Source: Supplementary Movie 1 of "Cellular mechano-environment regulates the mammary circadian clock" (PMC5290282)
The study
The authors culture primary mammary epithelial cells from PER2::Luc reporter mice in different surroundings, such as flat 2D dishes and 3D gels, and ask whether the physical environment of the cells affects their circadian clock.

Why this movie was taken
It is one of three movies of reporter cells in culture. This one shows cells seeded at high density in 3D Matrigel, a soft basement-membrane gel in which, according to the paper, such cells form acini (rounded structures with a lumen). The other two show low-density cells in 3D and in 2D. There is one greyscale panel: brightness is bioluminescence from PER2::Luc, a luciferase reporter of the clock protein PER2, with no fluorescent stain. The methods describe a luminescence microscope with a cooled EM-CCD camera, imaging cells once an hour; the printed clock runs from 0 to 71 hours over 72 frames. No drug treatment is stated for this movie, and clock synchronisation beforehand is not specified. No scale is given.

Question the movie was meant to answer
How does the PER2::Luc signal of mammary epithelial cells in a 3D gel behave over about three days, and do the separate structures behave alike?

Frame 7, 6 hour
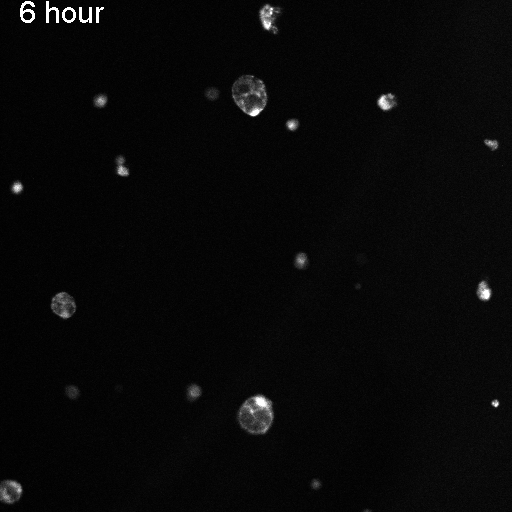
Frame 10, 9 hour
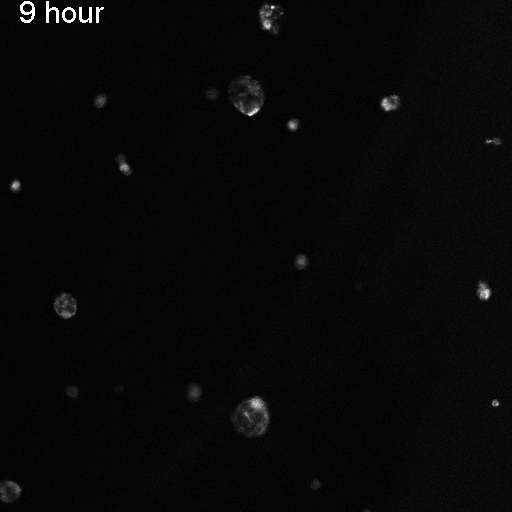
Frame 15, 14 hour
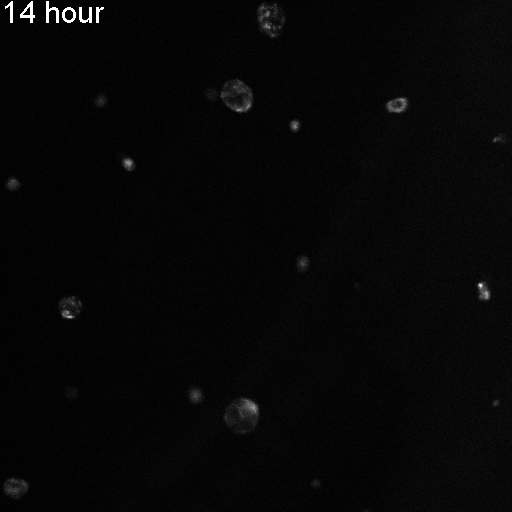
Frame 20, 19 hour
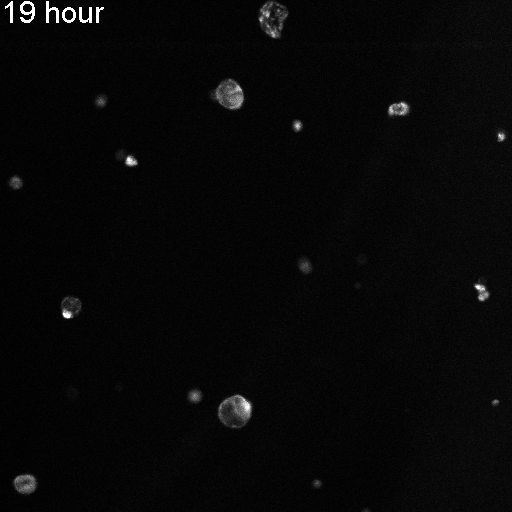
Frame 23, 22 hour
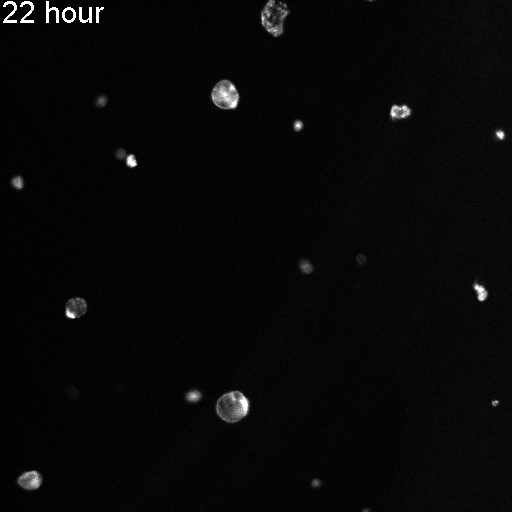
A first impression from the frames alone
Bright wall patches travel around both large acini, in opposite senses. In the lower acinus the brightest wall sector moves from the top of the shell (about hour 6) to upper right (about hour 16) and then to the right side (about hours 24-31). In the upper acinus the bright patch goes from the bottom (hours 0-10) to lower right (hours 22-32), right edge (about hour 34) and top right (hours 38-43). These are steady quarter-turns or more, in opposite directions, so shared drift cannot explain them. The notes mention rotation only as an excuse for changing internal views; these patches may make it measurable. The simplest reading is slow coherent rotation. A competing reading is that the cells stay put and different wall cells brighten in turn, a phase wave around the shell. Identity of the upper patch is uncertain near hours 14-21, when other wall spots also brighten.

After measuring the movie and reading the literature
Two mammary acini turn slowly, opposite ways
In one movie, two of six measured mouse mammary cell balls in a soft gel showed bright and dim wall features shifting round together, in opposite directions, for about a day, which looks like slow turning whose cause was not tested.

Mammary cells in a basement-membrane gel form balls with a cell wall round a lumen. In this clock movie two large balls have walls of uneven brightness, and the first reader proposed that bright patches travel round them in opposite senses.

The patches move in 2 of 2 large acini, but the full path holds in only one. In the lower, the bright sector goes clockwise from about 84 deg at 2 h to 3 deg at 24-32 h, mostly between 12 and 24 h. In the upper, it goes counter-clockwise from 282 to about 336 deg by 34 h. The supposed last step to top right is a handoff: one spot fades at about 335 deg while another at 27-57 deg brightens, both visible from 30 to 36 h.

Is this turning, or cells lighting up in sequence? A nuclear marker or z-stack would decide and does not exist here. The available test is whether dim features move too. With the patch masked they do so in 4 of 7 windows in each acinus, roughly 8-36 h, counter-clockwise in the upper and clockwise in the lower. Sectors away from the patch agree, 5 of 5 and 4 of 4. A dark notch in the lower wall moves 46 deg clockwise in 9 h. Imposed turns were recovered.

Several results go against simple rotation. Dim features do not turn before about 8 h. Patch and remaining wall often differ in speed, in either direction, and the pattern is lost by 8 h. The lower lumen appears to stay in place, noisily. Statistics are borderline: p=0.064 and 0.033 over 0-36 h, and a wall-only test failed for the lower acinus, p=0.196. Only 2 of 6 structures turn clearly.

I keep slow, non-rigid turning as the best reading for these two acini, at about 75%. Shared frame motion is excluded by opposite signs and fixed spots. Both acini also travelled 40-45 px left by 36 h, about 100 um by my reading of the bar in Supplementary Fig. 7A (inference). Whether cells drive the turn or the gel drags them was not tested.

The other two movies show no resolved acini. The paper's Fig. 5, Fig. 6 and Supplementary Fig. 7 plot only brightness. Mammary alveoli are already known to rotate, in either sense and much faster. What is left is a slow case in two mouse acini, and a caution: brightness in a fixed region of such a ball can mix clock rhythm with motion (inference).

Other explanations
(1) Phase wave round stationary cells, as sole cause: about 10%. For: the upper handoff at 34-38 h, the unequal speeds, no dim-feature turn before 8 h. Against: the dark notch and dim texture on all sides shift in one sense. It may still act on top.
(2) Out-of-plane tumbling, focus change, shrinkage or cell rearrangement as main cause: about 14%. For: the upper acinus shrinks from R 20 to about 12 px by 40 h; pattern correlation falls within 6-8 h. Against: shift of one sign in all sectors.
(3) Frame drift, stage rotation, splicing or saturation: about 1%. Opposite signs; structures a and i move 2 px or less; saturated pixels at most 7% (upper) and 13% at 0 h, at most 6% after 6 h (lower).
These three and the main reading add to 100%. A separate question is the driver if the turn is real: passive drag or gel shear, about 25%, against cell-driven rotation. For: both acini travel 40-45 px left while b, d and e between them move right by about 10-20 px, shear of the right sign in both. Against: a and g stay within about 4 px to 36 h; a rough estimate of shear gives only about 10 deg for the lower acinus (inference). Not tested directly.

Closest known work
Nearest opened: PMC10903482 (passages read). Human primary mammary organoids in collagen; alveoli rotate persistently at up to 1 um/min, 45% clockwise, 50% counter-clockwise of n=20. Same: mammary epithelium, rotation of either sense. Differs: human, collagen, much faster, nuclear label.
PMC6514079 (passages read): chick intestinal organoids in Matrigel; rotation in most of those that do not migrate far, about one in ten migrates at 10-20 um/h. Same: Matrigel, rotation and travel. Differs: species, tissue.
PMC4686989 (passages read): model of coherent rotation; cites rotation in spherical mammary acini.
PMC3277511 (Tanner 2012) and PMC3538193 (Wang 2013), rotation of mammary acini: tried, not in the open collection, known only by title and citation. Probably the closest precedents.
Left as new: only a slow, short-lived case in two primary mouse acini, seen through a clock reporter.

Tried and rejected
A first mask-based unwrapping gave a false jump in the lower acinus at 12-14 h (mask caught only the bright part) and false blocks at 53-67 h (merged neighbour); replaced by circle fits. The lower wall-only test was not significant (p=0.196); adding interior features over 0-36 h gave p=0.033, so the p value depends on the choice made. Narrow windows could not reach p below about 0.125. Lags of 8 h often lost the pattern. The dark-lumen tracker was too noisy to decide. Four smaller structures gave no clear rule. My earlier draft called the eight-sector test patch-masked; it was not, and this is corrected.

